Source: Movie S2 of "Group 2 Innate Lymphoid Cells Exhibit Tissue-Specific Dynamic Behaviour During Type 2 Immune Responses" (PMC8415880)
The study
The authors use intravital microscopy in anaesthetised CD2-GFP/IL-13-tdTomato double reporter mice to follow ILC2s and T cells in lymphoid organs and small bowel, with and without a helminth stimulus.

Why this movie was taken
It is a close view of the two cell types in a small intestinal Peyer's patch of an uninfected mouse. Green is CD2-GFP (T cells); red is IL-13-tdTomato. Red without green marks IL-13+ ILC2s; red and green in the same cell would mark Th2 cells. After a title card, a single panel shows a 3D rendering inside a white box outline, 48 µm deep, played at 3 frames per second. Scale bar 20 µm. Z stacks were taken every 40 s or less; a clock is printed under the scale bar (apparently h:min:s) and reads 00:36:15 in the last frame. Many file frames are repeats.

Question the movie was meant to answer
How do ILC2s and T cells move and position themselves relative to each other over time in the uninfected Peyer's patch?

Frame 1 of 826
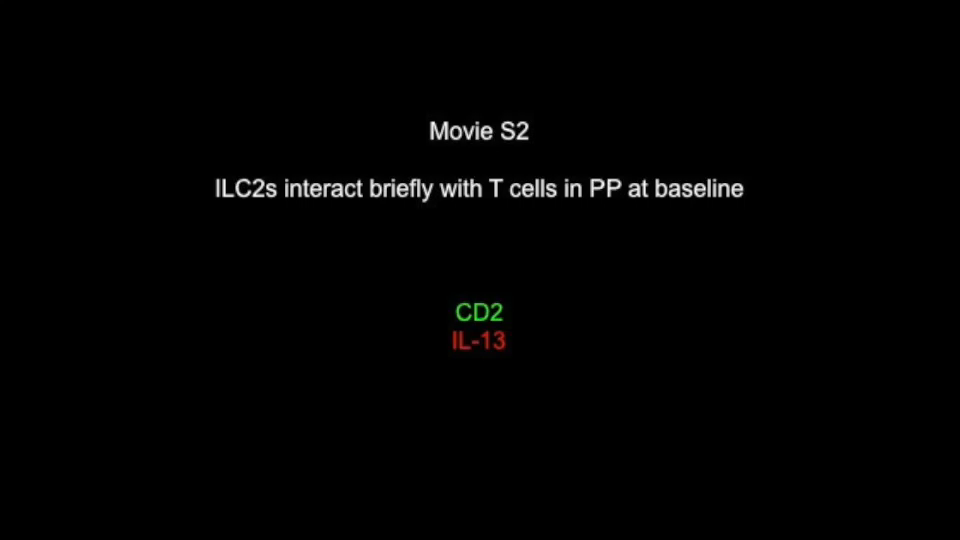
A Peyer's patch is a lymphoid organ in the wall of the small intestine, where B-cell follicles and the T-cell zones between them meet antigen delivered from the gut lumen. T cells usually crawl through such zones by amoeboid migration along stromal and dendritic-cell networks, touching many partners and pausing when they find cognate antigen. ILC2s lack antigen receptors; they respond to alarmins such as IL-33 and IL-25 and to neuropeptides by secreting IL-13 and IL-5. In other settings they also influence T cells directly, through MHC class II, OX40L or PD-L1, which requires the two cells to touch or come very close.

In this mouse, CD2-GFP marks T cells, and IL-13-tdTomato without GFP marks ILC2s that have switched on the IL-13 locus. A cell carrying both would be a Th2 cell, probably rare without a worm infection. The experiment asks whether ILC2s stay put or patrol, and how long T cells remain beside them.

No tissue is visible yet: this title card only names the markers and gives the authors' claim of brief contacts at baseline. The resting state, and that claim, must be judged from the cells themselves, since apparent overlap within a 48 µm-deep rendering need not mean contact.

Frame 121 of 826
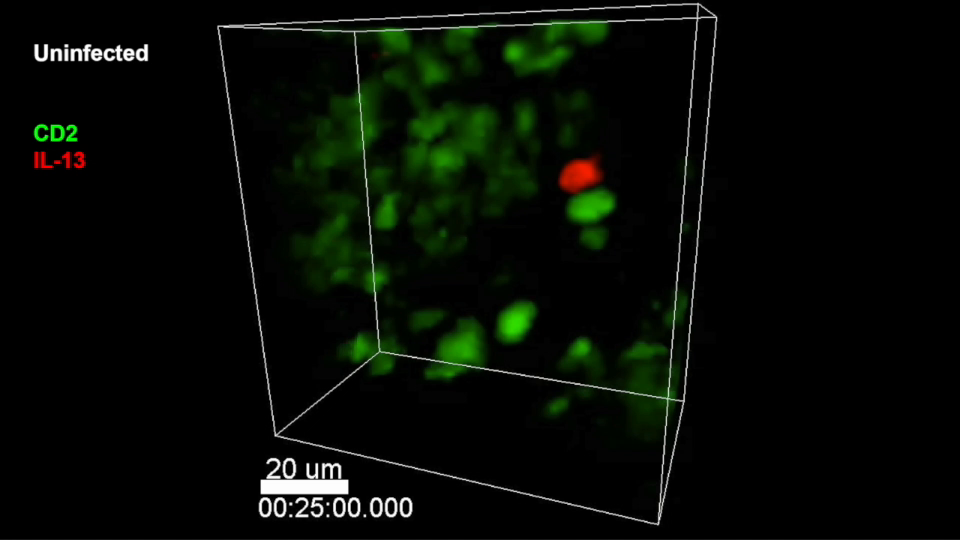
A single IL-13-producing ILC2 sits among many T cells, so in this piece of uninfected Peyer's patch some ILC2s already express the IL-13 locus without a worm stimulus, perhaps under local alarmin or neuropeptide tone. It carries tdTomato with no evident GFP, which fits an ILC2 rather than a Th2 cell. Its body is compact, roughly 10 µm across, with a short protrusion pointing away from the nearest T cell. That could be a leading edge, a trailing uropod or a probing process; only its later movement can tell.

One bright T cell lies against the opposite side of the ILC2, close enough for membrane-bound signals if they truly touch, although a gap in depth could be hidden. T cells crowd one side of the volume, while the ILC2 lies in a sparser region, possibly at the edge of a T-cell zone. The clock already reads 25:00, so when this pairing began is unknown, and about 11 minutes remain to see whether it lasts.

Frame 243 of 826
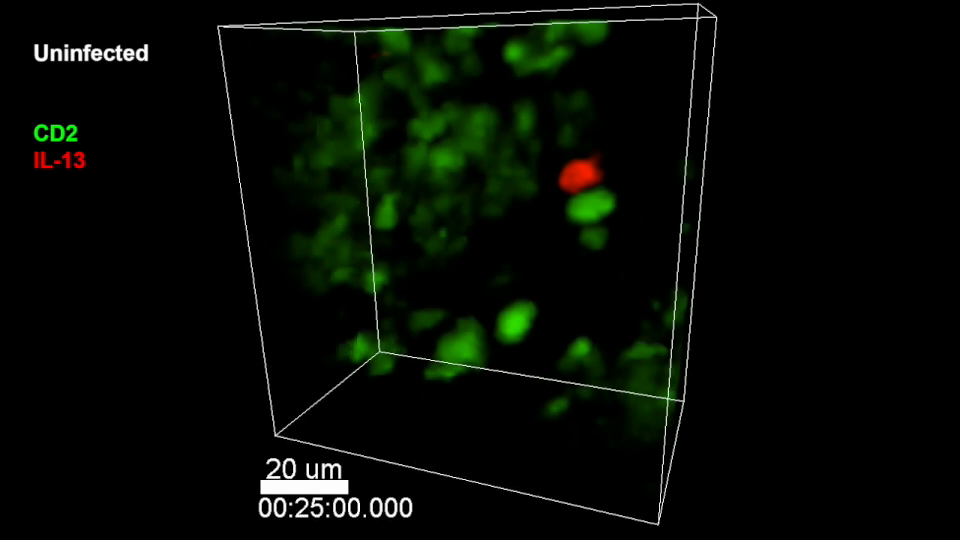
No biological time has passed: the clock still reads 25:00 and every cell keeps its shape and place, so the ILC2's stillness beside the T cell is a held image and says nothing about how long they stay together. During the hold the authors label the pair as IL-13+ and CD2+ and point to the border between them, marking this as the encounter to follow.

At that border the tdTomato and GFP signals abut without blending into a shared cell, which supports two separate cells, an ILC2 and a T cell, rather than one Th2 cell. The T cell's broad side faces the ILC2, a geometry that would allow receptor–ligand exchange across the membranes, but light microscopy at this resolution cannot show a synapse or any signal passing. A fainter T cell lies just beyond the first, so the ILC2 may simply be next to passing T-cell traffic.

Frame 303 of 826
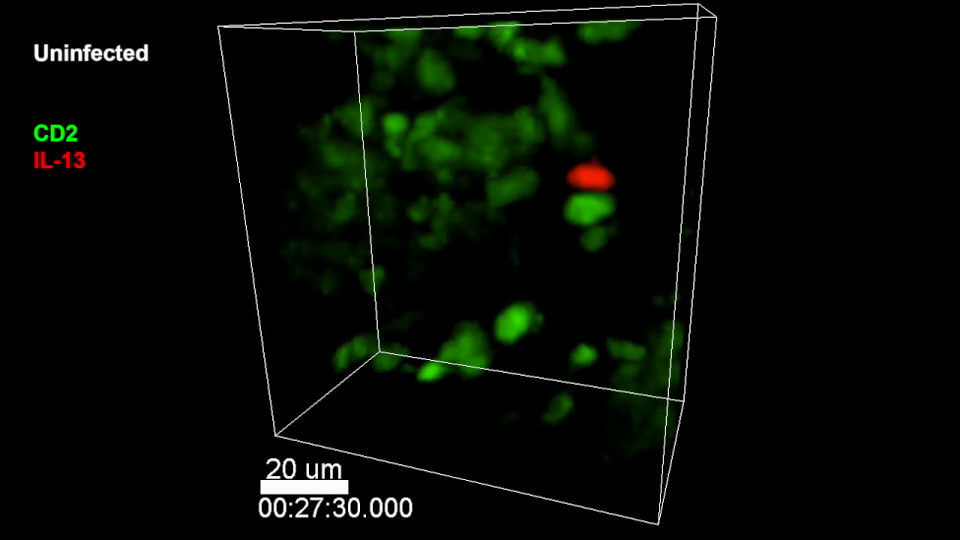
The ILC2 and its bright T-cell neighbour stay paired for these 2.5 minutes while both change shape, so they look alive and active rather than arrested. The ILC2 drifts only about 2 µm, largely withdraws its protrusion, becomes notched on the side facing the T cell, then flattens along it. That argues against the protrusion having been a leading edge; it more likely reflects cortical actomyosin remodelling in place. The flattening could widen contact, but a narrow dark gap remains, so adhesion is unproven.

Another T cell across the zone travels roughly 20 µm in projection, about 8 µm/min, within the usual range for T cells crawling through lymphoid tissue. Tissue conditions therefore permit migration, and the pair's stillness is probably local: adhesion, retention cues or confinement. However, the fainter T cell beyond the pair and a bright T cell farther away also barely move, so pausing is not unique to T cells beside an ILC2.

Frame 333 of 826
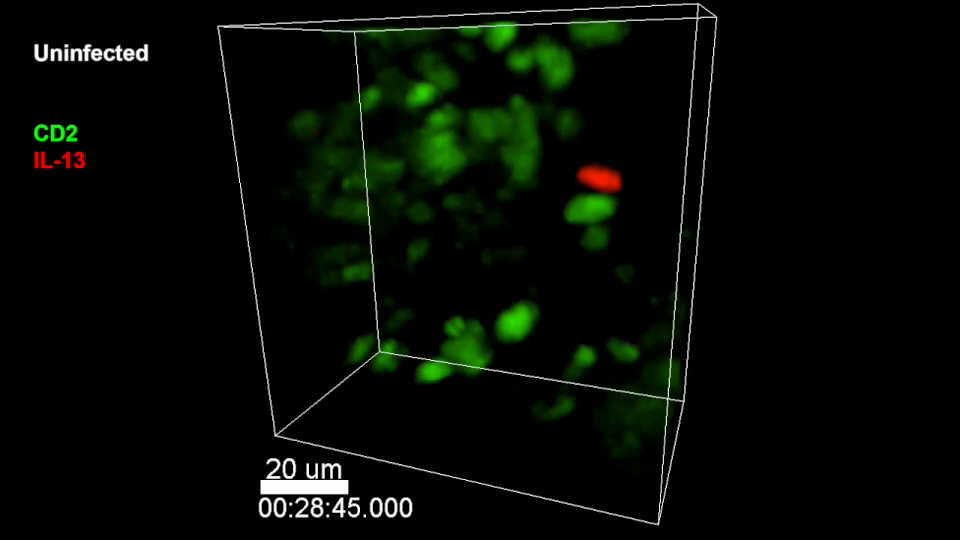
The ILC2 tilts on the spot, lowering one end toward its T-cell neighbour. For most of these 75 seconds the two lie broadside, with the ILC2 almost brushing the T cell at 27:55. Then, in the last 25 seconds or so, it loses its remaining small peak, narrows and tilts, so that a wedge of space opens beside its far end while the near end stays within about a micrometre of the partner. Its centre shifts only about 2 µm and the nearest gap hardly changes, so this is pivoting and reshaping, probably driven by cortical actomyosin, rather than patrolling or departure. The flattening noted earlier did not become a stable, wide interface. If the cells do touch, contact is probably loose and partial.

The partner T cell changes outline but holds its position, as does the fainter one behind it. Meanwhile a bright T cell in the crowded zone advances about 9 µm in projection, roughly 7 µm/min. Near the ILC2, T-cell signal stretches through a narrow neck before rounding up farther away, consistent with a cell squeezing through tissue, though overlapping cells could mimic this.

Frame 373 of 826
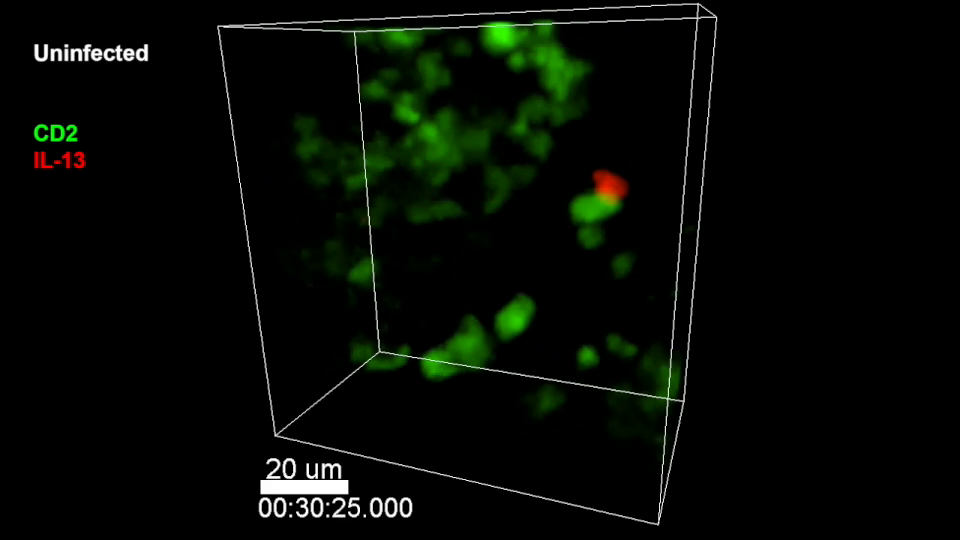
The ILC2 turns end-on to its T-cell partner and brings one end against or over it, so the pair is now closer than at any point so far. Over these 100 seconds the ILC2 keeps pivoting and shortens, while its centre shifts only about 3 µm. The dark seam closes by 29:10, and from 29:35 the tdTomato and GFP signals overlap in a small patch confined to the border, which grows through 30:00 and 30:25. The tilt therefore leads into a close approach.

The local overlap fits two cells touching, not a Th2 cell, though one lying in front of the other would look the same. The T cell barely moves, so ILC2 pivoting and reshaping do most of the closing. They have stayed neighbours for over five minutes. Meanwhile, the T-cell cluster nearby breaks into smaller, thinner shapes, consistent with continuing traffic, and a small, dim T cell has appeared about 17 µm from the ILC2, while another bright T cell stays put without an ILC2.

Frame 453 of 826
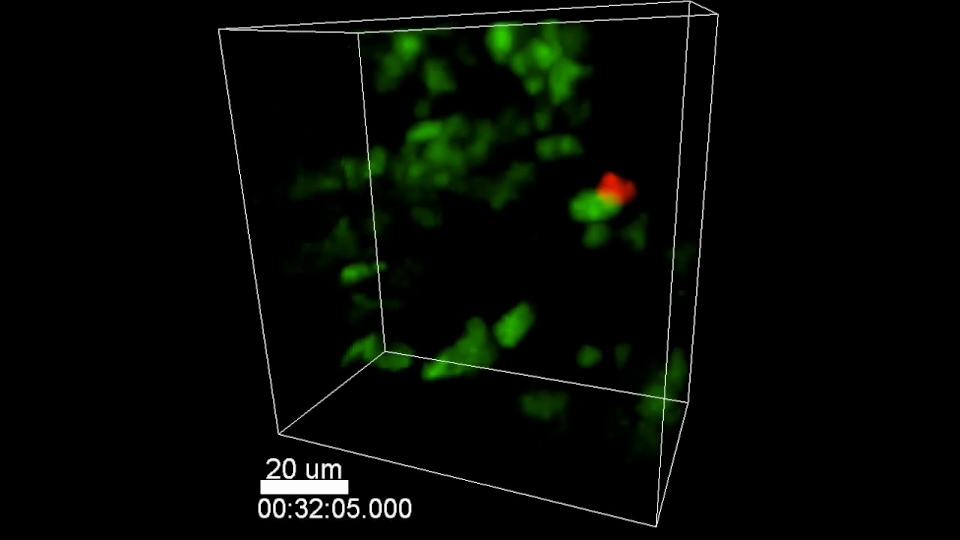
The ILC2 keeps hold of its place against the T cell while its free side stays active, so the close approach has become a sustained association. The small tdTomato–GFP overlap at their border, widest at 30:50, persists to 32:05, about two and a half minutes since it appeared, and the pair have now been neighbours for seven. Over the same time the ILC2 changes from a compact body to a pointed one at 31:15, then to a lobed, blunt-armed shape, while its centre shifts only 1–2 µm and its bearing around the partner stops changing. That fits cortical actin-driven probing around an anchored end, although confinement in tissue could look similar.

The T cell keeps its rounded, broad form and hardly moves, and the fainter one behind it also stays. The small dim T cell travels about 7 µm toward the pair, mostly after 31:15, and by 32:05 is triangular, with a thin process reaching toward the fainter neighbour, so traffic continues around them. The clock then holds at 32:05 as the view begins to turn; the turn is still too slight to show whether the overlap is contact or superposition in depth.

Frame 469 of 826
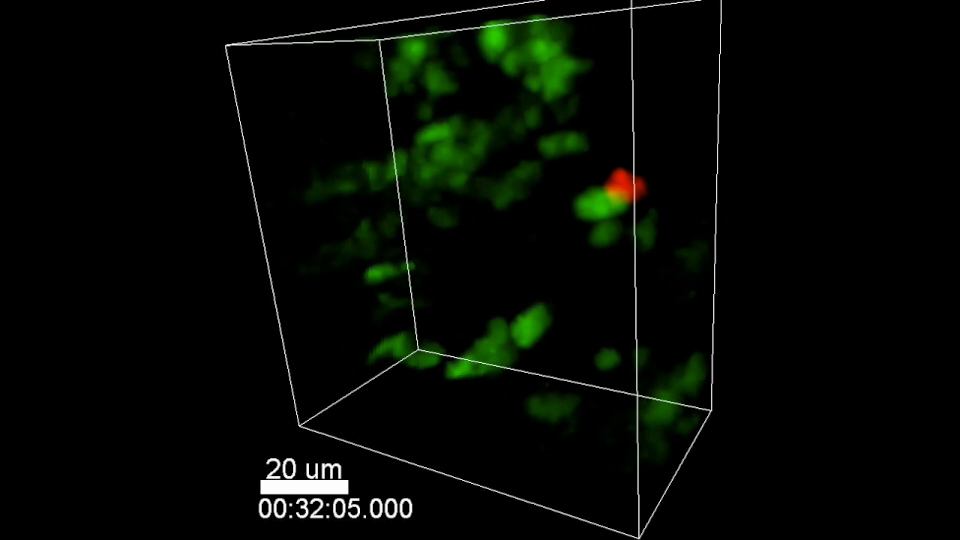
No biological time passes here: the clock holds at 32:05 while the view turns around the tissue, so none of the apparent shifts are migration. The new angle instead tests whether the ILC2 and T cell are truly close. T cells elsewhere shift by clearly different amounts, or even in opposite directions, as the view turns, which reveals their spread in depth. The ILC2 and its partner move almost together, separating by less than about 1 µm in projection, and no dark gap opens between them.

The pair therefore probably lies at similar depth, which makes direct contact more likely than a chance line-up. The overlap patch seems to shrink slightly but stays confined to the border, so part of it may be superposition or optical blur. It still reads as two cells, not one Th2 cell. The turn so far is modest, so a gap of a few micrometres remains possible, and proximity alone does not show signalling.

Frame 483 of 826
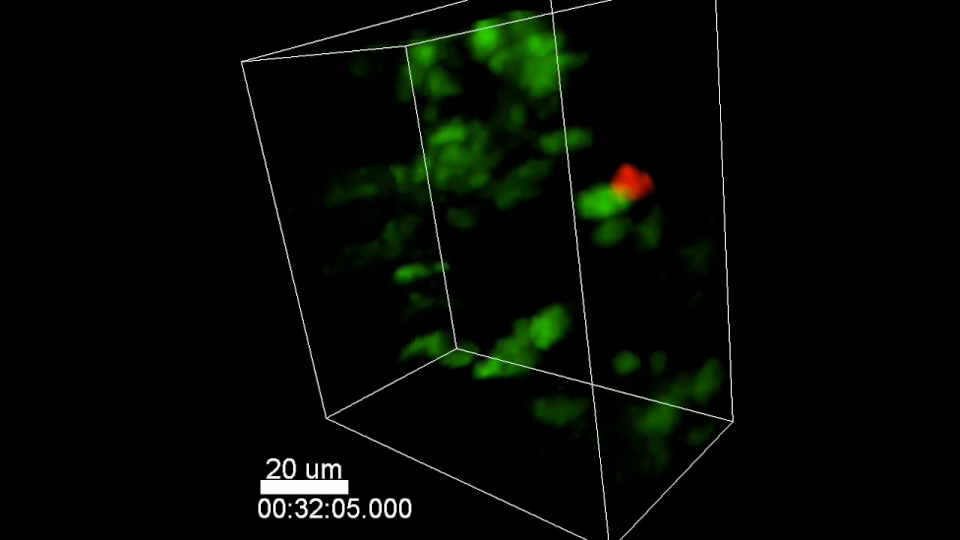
The tissue is still held at 32:05, so the cells have not moved; the further turn only refines how the ILC2 and T cell are arranged in depth. The pair still meets end to side with no dark gap. Their centres separate by only about 0.7 µm more in projection, while T cells across the zone shift by up to about 7 µm. That strengthens the case for real apposition over a chance line-up, though the slight separation suggests that the ILC2 sits at a somewhat different depth from its partner's centre.

The tdTomato–GFP overlap becomes a narrow patch at the junction, leaving most of each body in its own marker. This again fits two cells rather than one Th2 cell, with blur probably contributing to the overlap. The fainter T cell shifts almost with the pair, so it probably lies at a similar depth, making this a small local group. Whether any signal passes remains unknown.

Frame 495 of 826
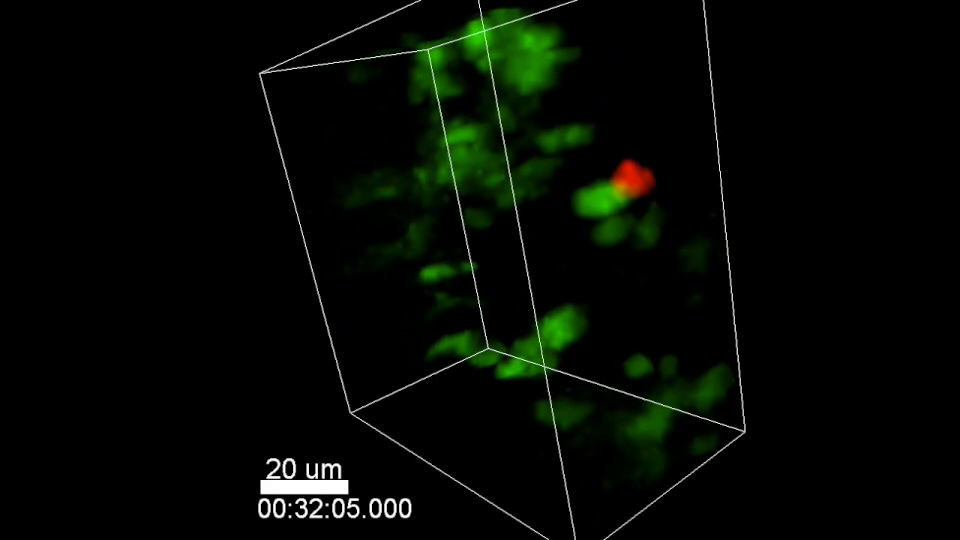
The tissue is still held at 32:05, so neither cell has migrated, and the continuing turn serves only as a further test of contact. The ILC2 and its T-cell partner stay joined end to side. Their centres separate by well under 1 µm in projection, while T cells on the far side of the zone shift by up to about 6 µm and those in the upper cluster slip slightly the other way. The small tdTomato–GFP overlap stays at the junction, with no gap opening, so true apposition remains the best reading and a single Th2 cell remains unlikely.

The fainter T cell behind and another T cell about 15 µm away also keep pace with the pair, however. Moving together therefore shows similar depth rather than touch, and the case for contact rests mainly on the unbroken border. From this angle the ILC2's free side still looks lobed, so its irregular outline is probably real three-dimensional shape. Whether the contact lasts must wait for the clock to restart.

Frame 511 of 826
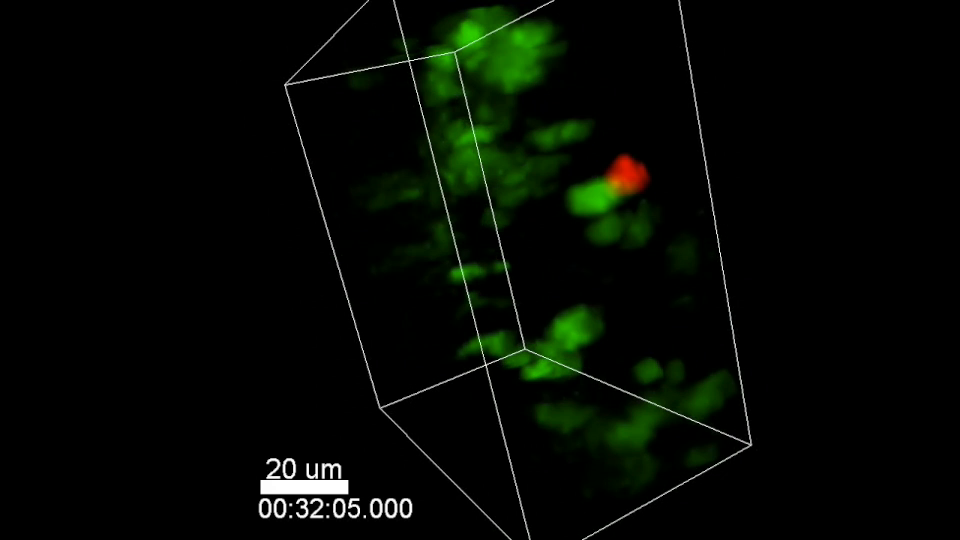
The tissue is still held at 32:05, so the ILC2 and T cell have neither moved nor changed shape; only the viewing angle has. The pair still meets end to side with no dark gap. Their centres separate by roughly 0.5–1 µm in projection, while T cells across the zone shift by about 6–7 µm relative to the scene. The tdTomato–GFP overlap stays a small patch at the junction, as expected for two cells pressed together rather than one Th2 cell, though optical blur, usually worst along depth, could still bridge a thin gap.

From this side the ILC2 looks more compact and angular, so how lobed it appears depends partly on viewpoint, and I would read single-view shape changes cautiously. The two fainter T cells below the partner still shift with the pair, which supports a small local group at similar depth. This view adds confidence about arrangement, but nothing about how long the association lasts or whether it carries a signal.

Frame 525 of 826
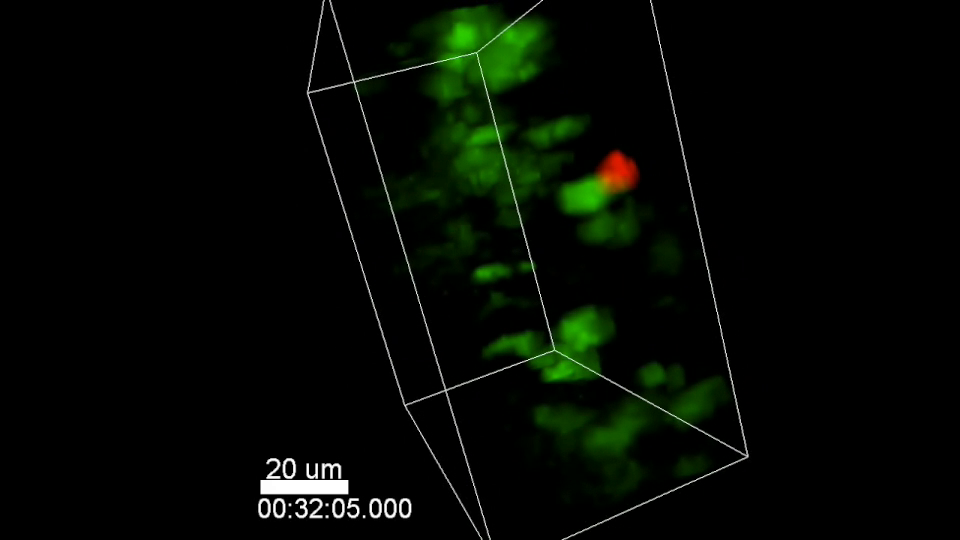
The tissue is still held at 32:05, so the ILC2 and T cell have done nothing new; the turning view only tests again whether they touch. Their centres keep the same separation in projection, both sliding about 2 µm together, while small T cells across the zone shift about 6 µm the opposite way. No gap opens, and the tdTomato–GFP overlap remains a small patch at the junction, so two apposed cells remain the best reading.

The two fainter T cells below the partner offer a useful caution. Their outlines, separated by a notch before, now nearly merge although no time has passed, so they probably differ slightly in depth, and the local group is somewhat less flat than I suggested. Cells can thus appear joined through viewpoint alone. The ILC2 pair is more convincing because its border has stayed closed through the whole turn, but a gap below optical resolution cannot be excluded.

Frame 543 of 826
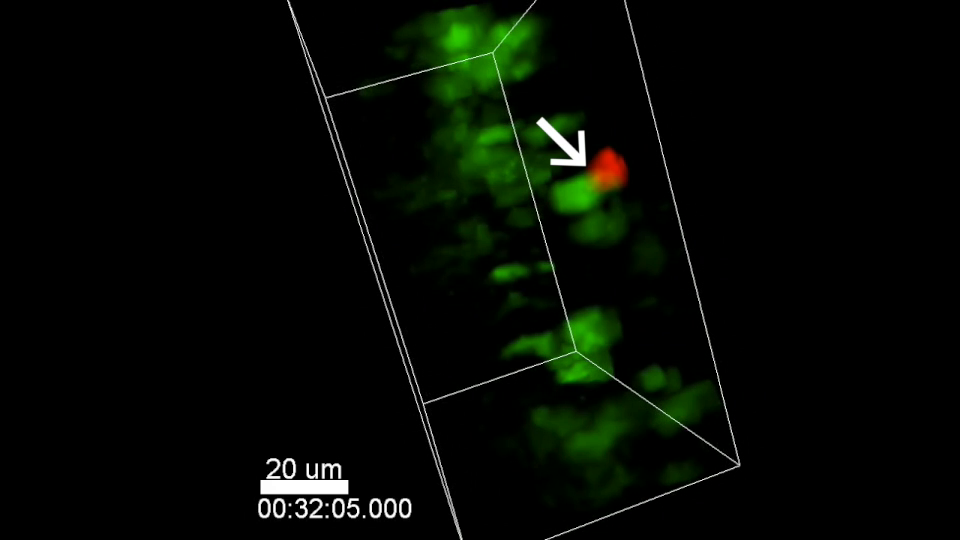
The ILC2 and its T-cell partner are still held at 32:05, so neither has moved or reshaped, and this part of the turn adds only another angle on their contact. Their centres now stand about 9 µm apart, against 6.5 µm before the turn began. The unturned view therefore foreshortened the pair: one cell lies several micrometres deeper than the other, and some of the overlap seen earlier was superposition. Nine micrometres is still about one cell width, as expected for two cells side by side, and the border stays closed. The authors now mark it with an arrow. That is their reading of contact, not new evidence; a gap below optical resolution remains possible.

The likely contact has been visible for only about two and a half minutes of tissue time. In lymph nodes, T cells scanning dendritic cells without cognate antigen stay a few minutes on average (PMC3499258), whereas antigen-driven binding can last hours (PMC6579912), so this pair could still be in a passing encounter. Whether they separate after the clock restarts will test the authors' claim of brief baseline contacts.

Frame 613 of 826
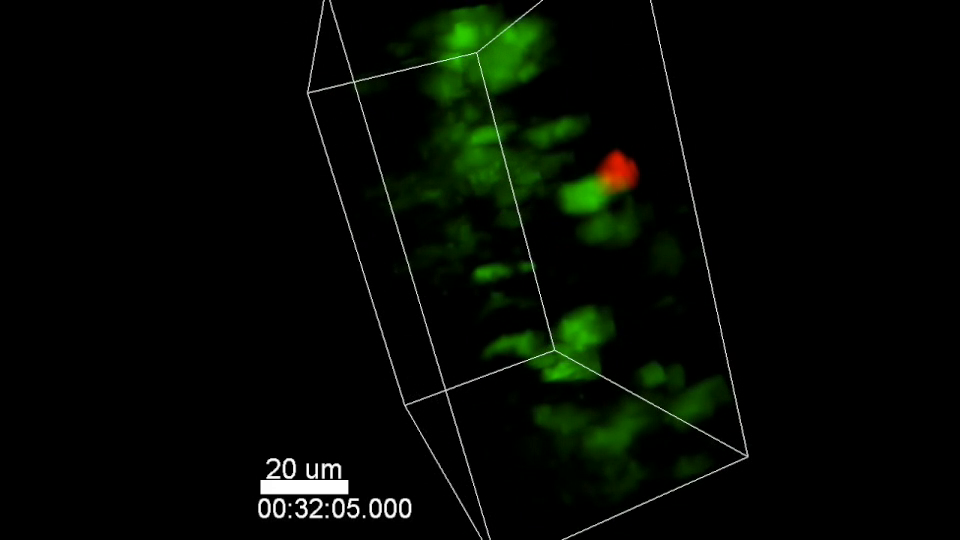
The system has not advanced: the clock still reads 32:05, so the ILC2 and T cell are frozen at the same instant. The view pauses, turns slightly further, then begins to swing back through angles already shown. Seeing the border closed again is therefore the same evidence twice, not a second test, and nothing is added to the roughly two and a half minutes of likely contact already seen.

The pair keeps its spacing of roughly 9 µm between centres, about one cell width, with the tdTomato–GFP overlap confined to the junction, so two closely apposed cells remain more likely than a Th2 cell.

With the arrow gone, an elongated T cell is clearer about 15 µm from the ILC2, separated from the pair by dark space. Its long shape could suit crawling, but only restarted time can show whether it moves, or whether the pair parts.

